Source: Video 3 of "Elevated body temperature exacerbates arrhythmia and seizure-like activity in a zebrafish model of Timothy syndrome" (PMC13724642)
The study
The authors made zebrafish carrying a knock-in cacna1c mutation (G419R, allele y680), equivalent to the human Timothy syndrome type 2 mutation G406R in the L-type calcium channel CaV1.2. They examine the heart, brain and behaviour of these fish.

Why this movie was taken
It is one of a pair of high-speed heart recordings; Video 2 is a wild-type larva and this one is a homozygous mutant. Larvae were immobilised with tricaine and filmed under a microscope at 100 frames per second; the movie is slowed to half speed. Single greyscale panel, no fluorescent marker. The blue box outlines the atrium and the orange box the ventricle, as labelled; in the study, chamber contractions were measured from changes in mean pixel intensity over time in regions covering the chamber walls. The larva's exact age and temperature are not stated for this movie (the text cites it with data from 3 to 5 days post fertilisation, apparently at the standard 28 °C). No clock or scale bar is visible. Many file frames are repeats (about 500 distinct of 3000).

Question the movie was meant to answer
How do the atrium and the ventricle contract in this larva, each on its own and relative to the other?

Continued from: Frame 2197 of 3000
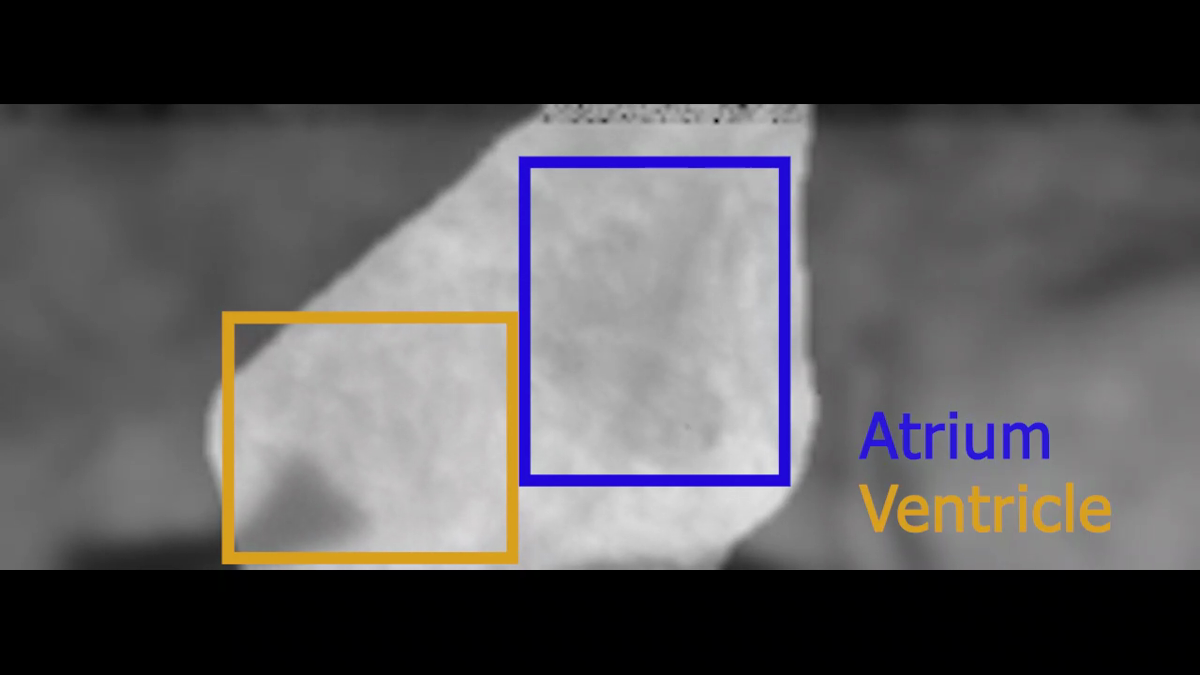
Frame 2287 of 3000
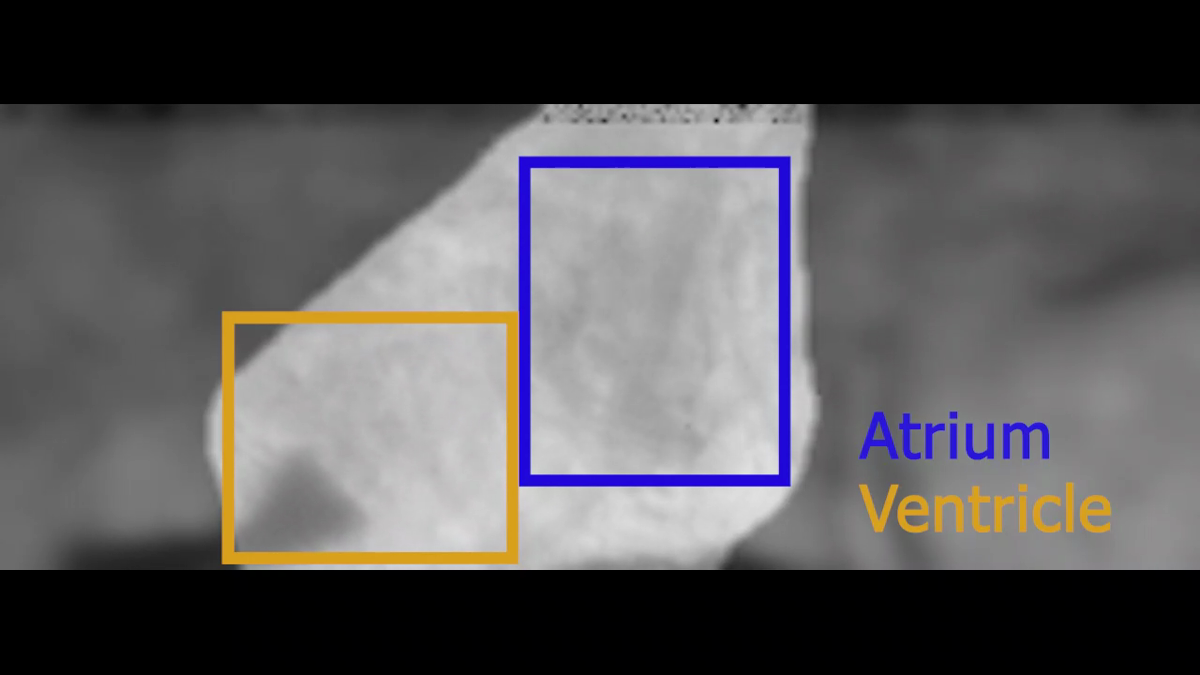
The atrium contracts twice again while the ventricle completes one filling and emptying. The full atrium first empties sharply, paling at its margins as the ventricle darkens with blood. It partly refills, then pales again almost as widely, leaving residual blood toward the ventricle and a narrow strip beside it. The ventricle has already lightened almost completely when this second squeeze arrives, so most of its ejection is probably over, and it stays pale while the atrium fills.

A second contraction returning at the same point in the cycle makes an occasional stray beat less likely and fits stable 2:1 conduction: prolonged calcium entry through mutant CaV1.2 probably leaves the ventricle refractory to every other impulse. The atrium waits longer after the second squeeze, more than 50 frames, than between the two, about 35. A regularly coupled, blocked early atrial beat would also repeat in this way, so atrial timing alone does not separate the two.

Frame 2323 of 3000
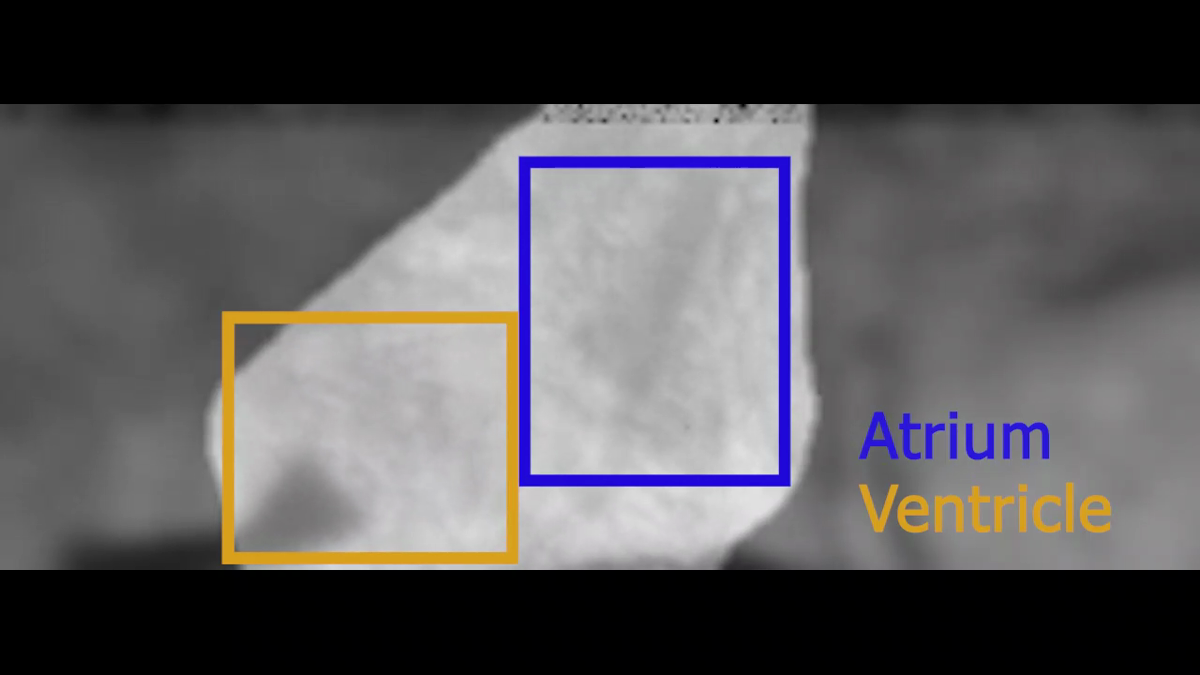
The atrium delivers its strong stroke and then partly refills, while the ventricle fills and ejects. Atrial blood clears first from the wall farthest from the ventricle, then across the chamber, leaving a narrow core, and the ventricle darkens in step. The core then widens more slowly than it shrank, as expected if venous return refills a relaxing atrium. The ventricle lightens from its outer part inward, with darker patches remaining longest on the atrial side; these are probably blood not yet ejected, though contracted wall could look similar. By the end it is nearly pale, so most of its ejection is probably done.

Both chambers therefore still respond to this conducted beat despite G419R. The atrium is only partly refilled at the end, and its margins, led by the wall farthest from the ventricle, are just starting to pale again. That is probably the beginning of a second squeeze, about 35 frames after the first, but the interval stops before it shows whether the ventricle answers.

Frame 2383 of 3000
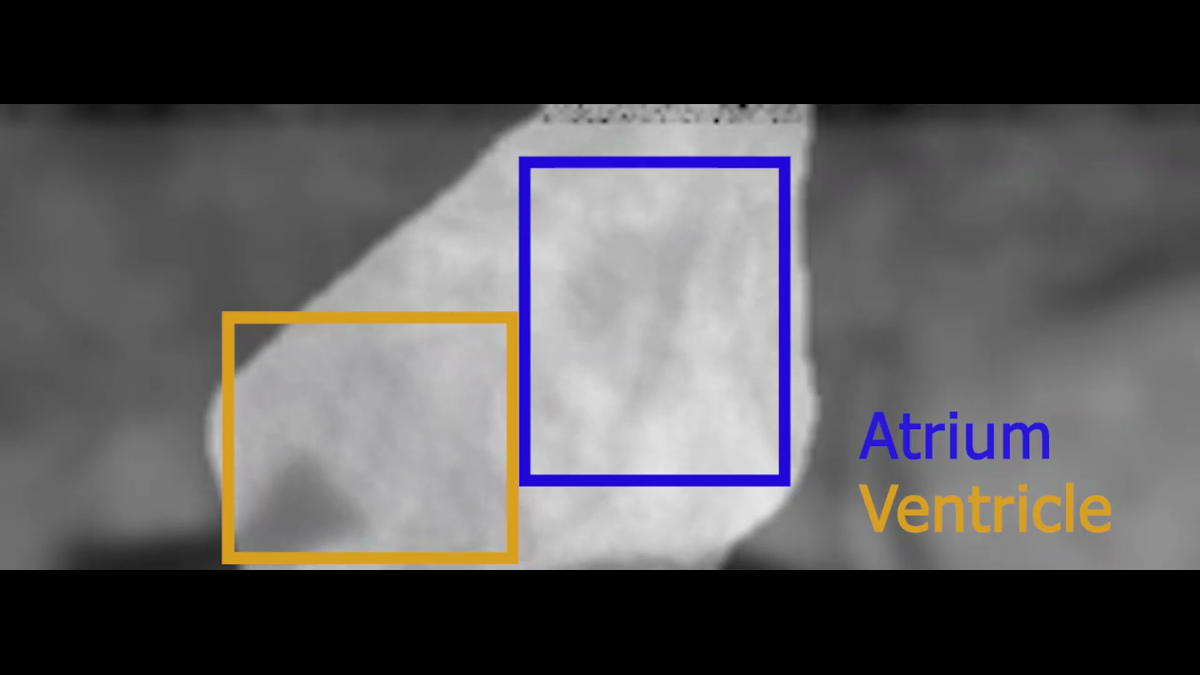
The atrium completes its second squeeze, refills and starts another strong stroke, while the ventricle fills only with that last stroke. From its partly refilled state, the atrium quickly pales along both flanks, leaving a narrow strip and a patch of residual blood. The ventricle keeps some darker patches but does not darken anew; it becomes evenly pale as blood spreads back through the atrium.

The atrium then fills and stays full before paling abruptly, and this time the ventricle darkens throughout. Similar atrial strokes with different ventricular responses strengthen 2:1 conduction, with prolonged calcium entry through mutant CaV1.2 probably keeping the ventricle refractory to the first of these two impulses. The wait after the unanswered squeeze is about 53 frames, against about 35 before it. That extra time would help the ventricle recover, but it also means the atrium is not evenly paced, so a coupled early atrial beat is not excluded.

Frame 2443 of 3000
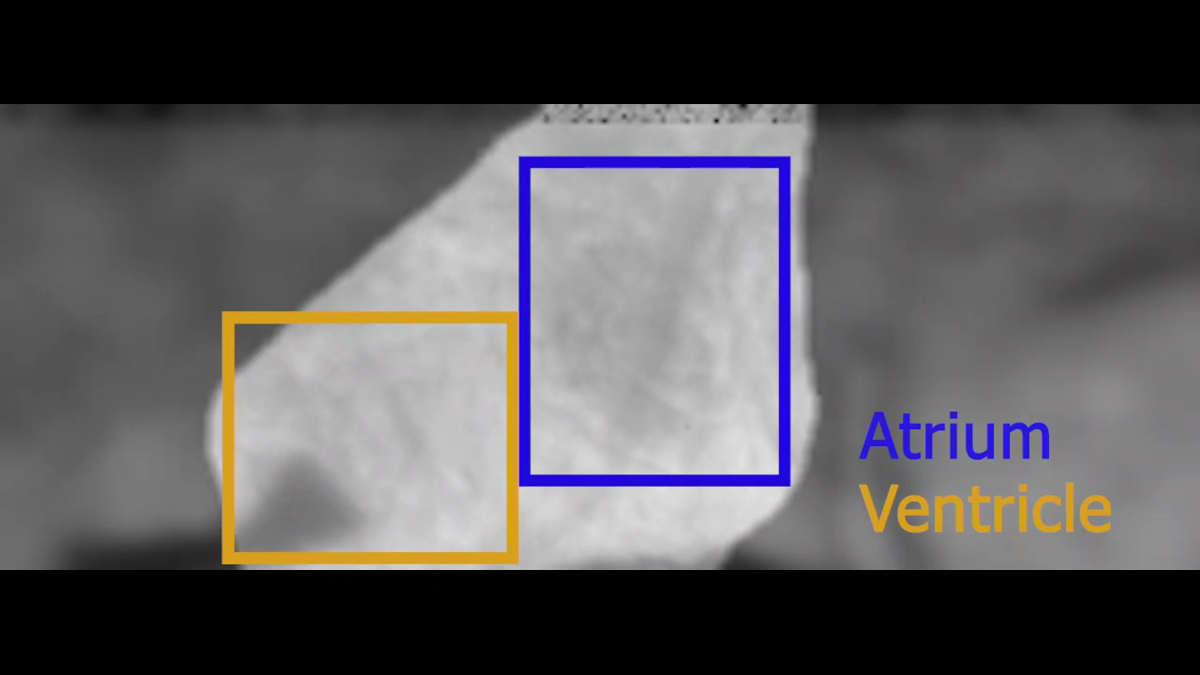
The heart repeats its two-to-one pattern: the atrium finishes its strong stroke, refills and squeezes again, while the ventricle goes through only one filling and ejection. The ventricle is darkest as the atrium is emptiest, and its part nearest the atrium stays dark longest, as expected of the region that receives blood from the canal. As the atrium refills, the ventricle clears from its outer part and is nearly pale when the second squeeze comes.

The atrium then pales along its flanks, keeping a patch of residual blood. The ventricle does not darken again and is pale beside the refilled atrium.

The second squeeze starts about two fifths of the way from one strong stroke toward the next, judging by earlier cycles, not midway. That is against a metronomic atrium. A pacemaker that fires sooner after a conducted beat, or a coupled early beat, fits better. Prolonged CaV1.2 calcium entry probably leaves the ventricle refractory to that impulse, but its electrical state is not recorded here.

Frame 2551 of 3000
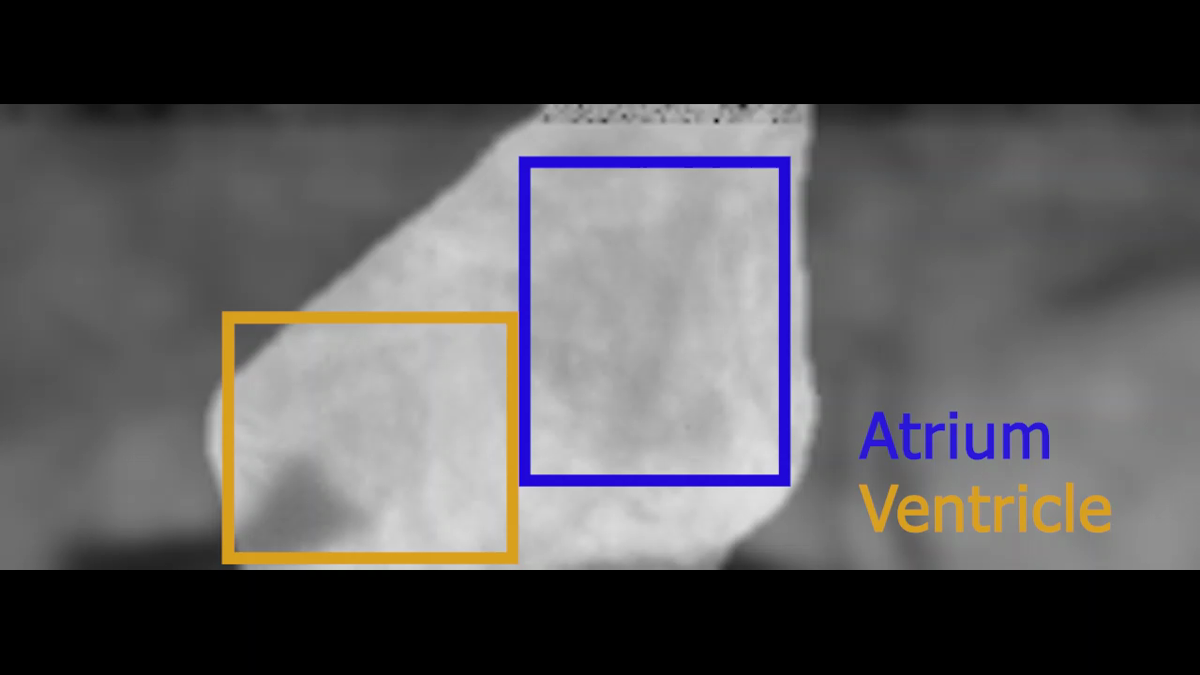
The atrium again contracts twice and the ventricle answers only the strong stroke. The atrium first settles into its filled state beside a pale ventricle, then abruptly pales around a narrow core while the ventricle darkens throughout, as expected if it receives that blood. The ventricle stays dark as the atrial core begins to widen, then lightens more gradually, probably ejecting, and is nearly pale within about 30 frames.

The second atrial squeeze follows about 35 frames after the first. The partly refilled chamber pales again over one end and both flanks, leaving an oblique core and a fainter patch toward the ventricle, nearly as empty as after the strong stroke. The ventricle stays pale. Blood then spreads outward from the core and the atrium fills slowly until the end.

The pattern therefore continues without a missed squeeze, and ventricular refractoriness from prolonged CaV1.2 calcium entry remains the leading guess. The squeeze again comes before the middle of the cycle, so even atrial pacing gains no support.

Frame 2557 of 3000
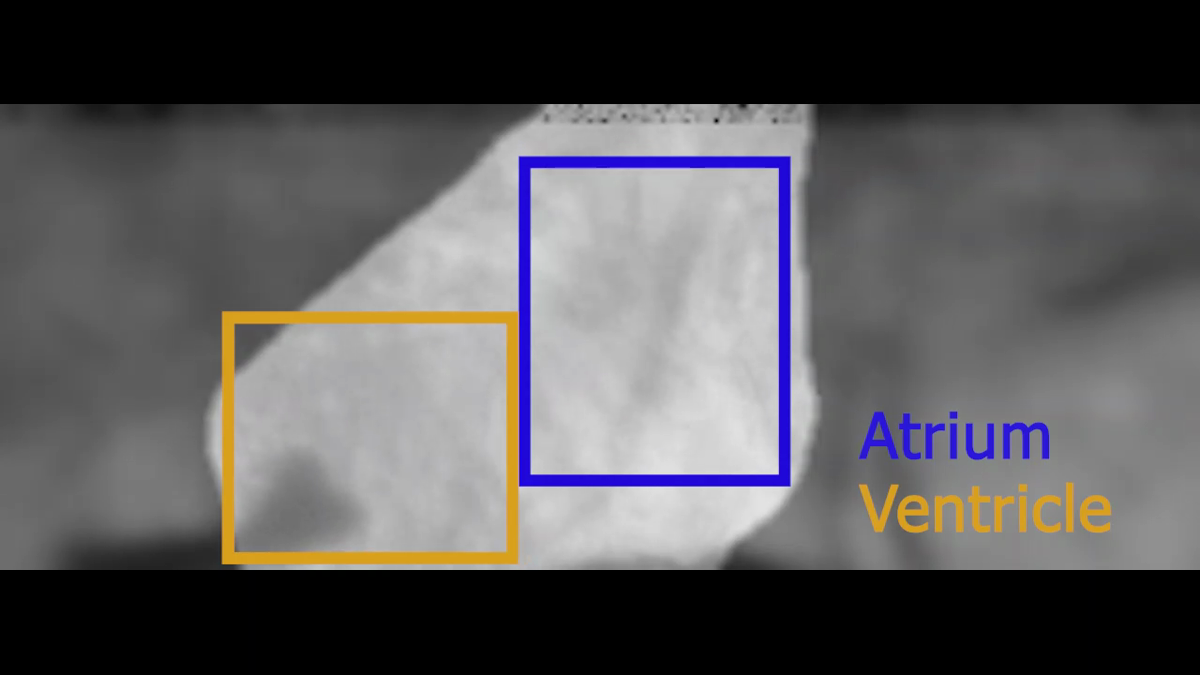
The atrium starts its next strong stroke and the ventricle responds, so this impulse probably belongs to the conducted set. From full, the atrium quickly pales along the wall farthest from the ventricle and then across most of the chamber. A narrow oblique core of blood is left, with a fainter patch toward the ventricle. Most of this clearing takes only a few frames, far faster than the preceding refilling, as expected of active atrial shortening against passive venous return.

The ventricle, pale and patchy before the stroke, becomes evenly darker, most simply because it has relaxed enough to accept the blood. If prolonged CaV1.2 calcium entry does block alternate impulses, the long wait before this one would have given the ventricle time to recover. One answered stroke cannot test that, however, and the evidence for 2:1 conduction still rests on earlier cycles with an unanswered second squeeze.

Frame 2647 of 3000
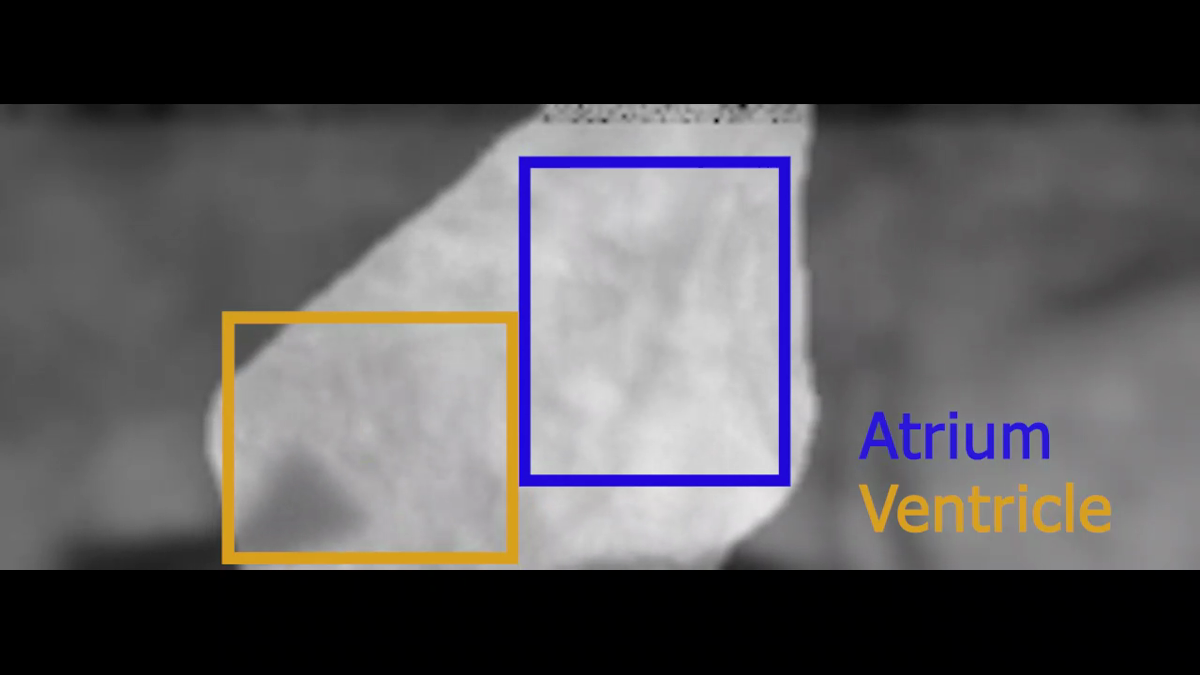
The heart completes another full cycle: the atrium empties strongly at both ends of the interval, squeezes once in between, and the ventricle answers only the two strong strokes. As the atrial core widens, the ventricle clears from its outer part, staying darkest on its atrial side, as it probably ejects.

About 34 frames after the strong stroke the atrium squeezes again. Blood that had spread outward withdraws, leaving an oblique band and a residual patch toward the ventricle, and the chamber reaches most of its emptied brightness. The ventricle, already pale, does not darken in answer. The atrium then fills steadily over about 50 frames and abruptly pales, and this time the ventricle darkens fully.

The squeeze falls about two fifths of the way through the cycle, so the atrial impulses are not evenly paced. The pairing is nevertheless regular, and strong strokes recur every 88 frames or so as before. A ventricle that answers every other impulse, as expected if prolonged CaV1.2 calcium entry keeps it refractory, fits this; the uneven pacing needs a further cause.

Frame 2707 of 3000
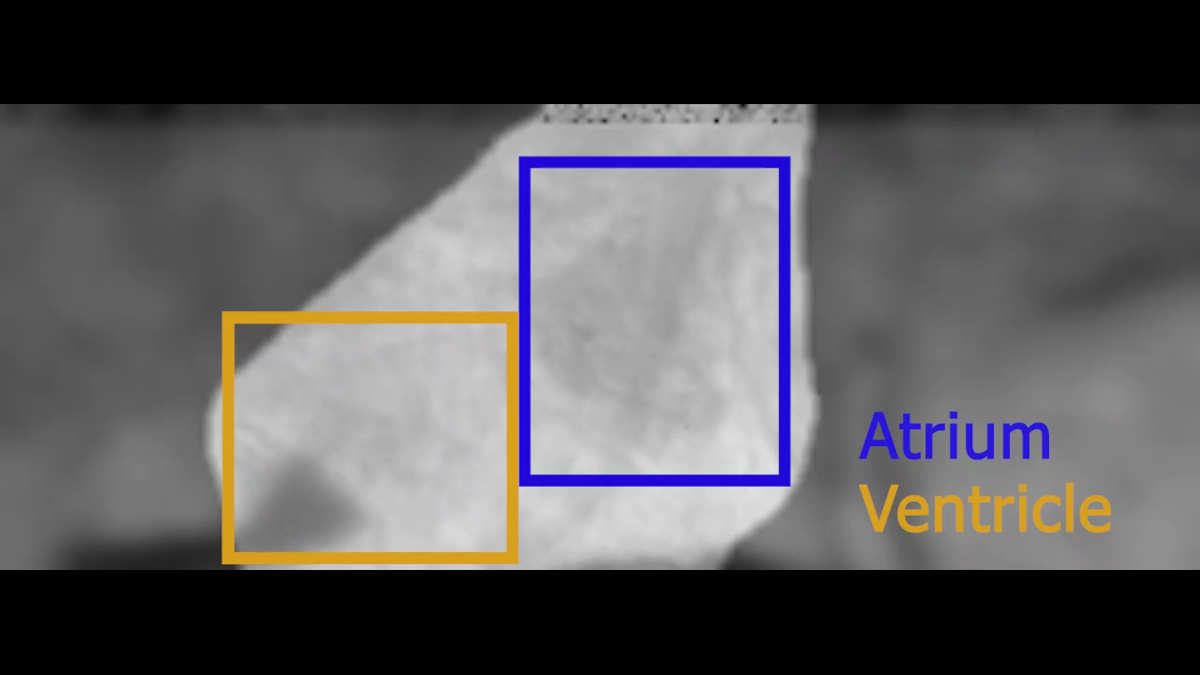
The atrium recovers from its strong stroke, squeezes a second time and refills, while the ventricle clears without filling again. Blood first widens the narrow atrial core and spreads outward. The ventricle, dark early on, lightens meanwhile, probably ejecting, and is nearly pale when the atrium pales abruptly again, leaving an oblique strip and a residual patch toward the ventricle. The ventricle does not darken in answer and stays pale as the atrium fills.

The atrium regains its blood much faster after this squeeze than after the strong stroke. That fits a contraction that began from a partly filled chamber and sent little blood forward, with some perhaps pushed into the veins and returning on relaxation; backflow from the ventricle could also contribute.

This squeeze again follows the strong stroke by about 35 frames, short of the midpoint if the earlier spacing of strong strokes holds. It supports two atrial contractions per ventricular beat but not an evenly paced atrium. Prolonged CaV1.2 calcium entry probably keeps the ventricle refractory then, but the next strong stroke is not yet seen.

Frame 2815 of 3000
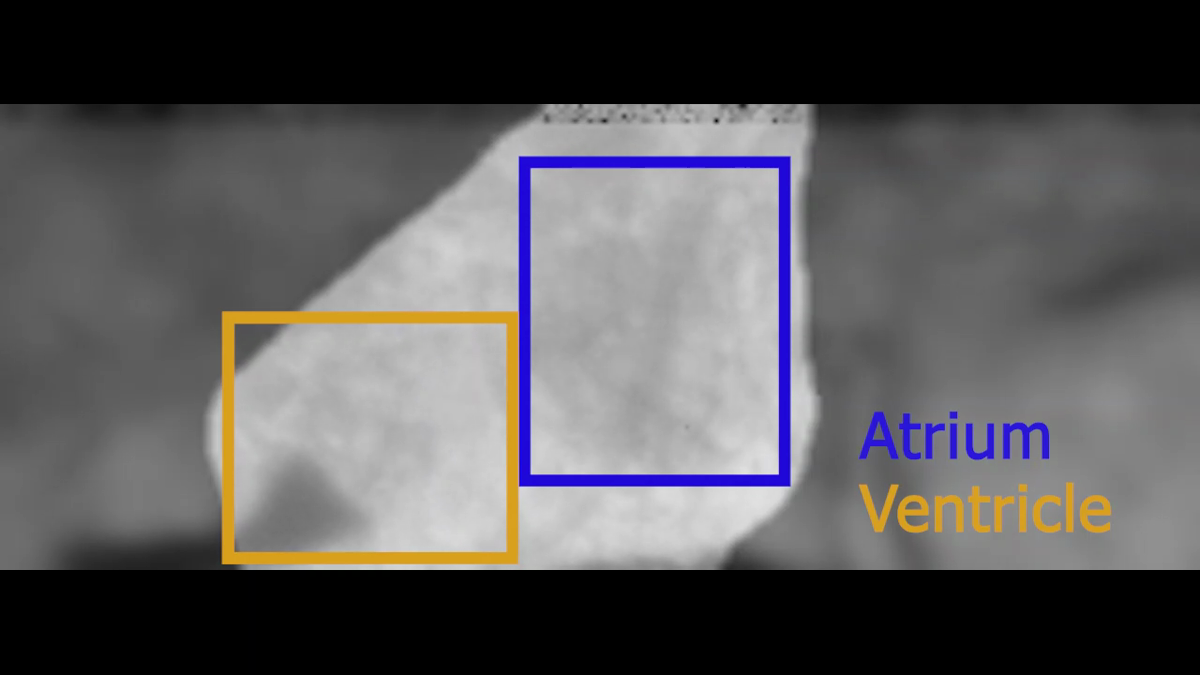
The atrium delivers another strong stroke that the ventricle answers, then a second squeeze that it does not. The full atrium suddenly clears to a thin oblique core while the ventricle, pale until then, darkens throughout and most on its atrial side, as expected if it receives blood through the canal. The stroke comes about 88 frames after the last strong one, as before, so the ventricular rhythm still looks regular. By now the ventricle has probably recovered from the long refractory period expected of mutant CaV1.2.

Blood then widens the atrial core while the ventricle lightens, probably ejecting. About 35 frames after the strong stroke the atrium pales again over one end and its flanks, back to an oblique core with a patch toward the ventricle, and the ventricle stays pale. The atrium then fills slowly to the end of the interval.

The squeeze is as strong as in earlier cycles and at the same point in the cycle. The atrium has therefore not dropped a beat, and the two-to-one pattern holds.

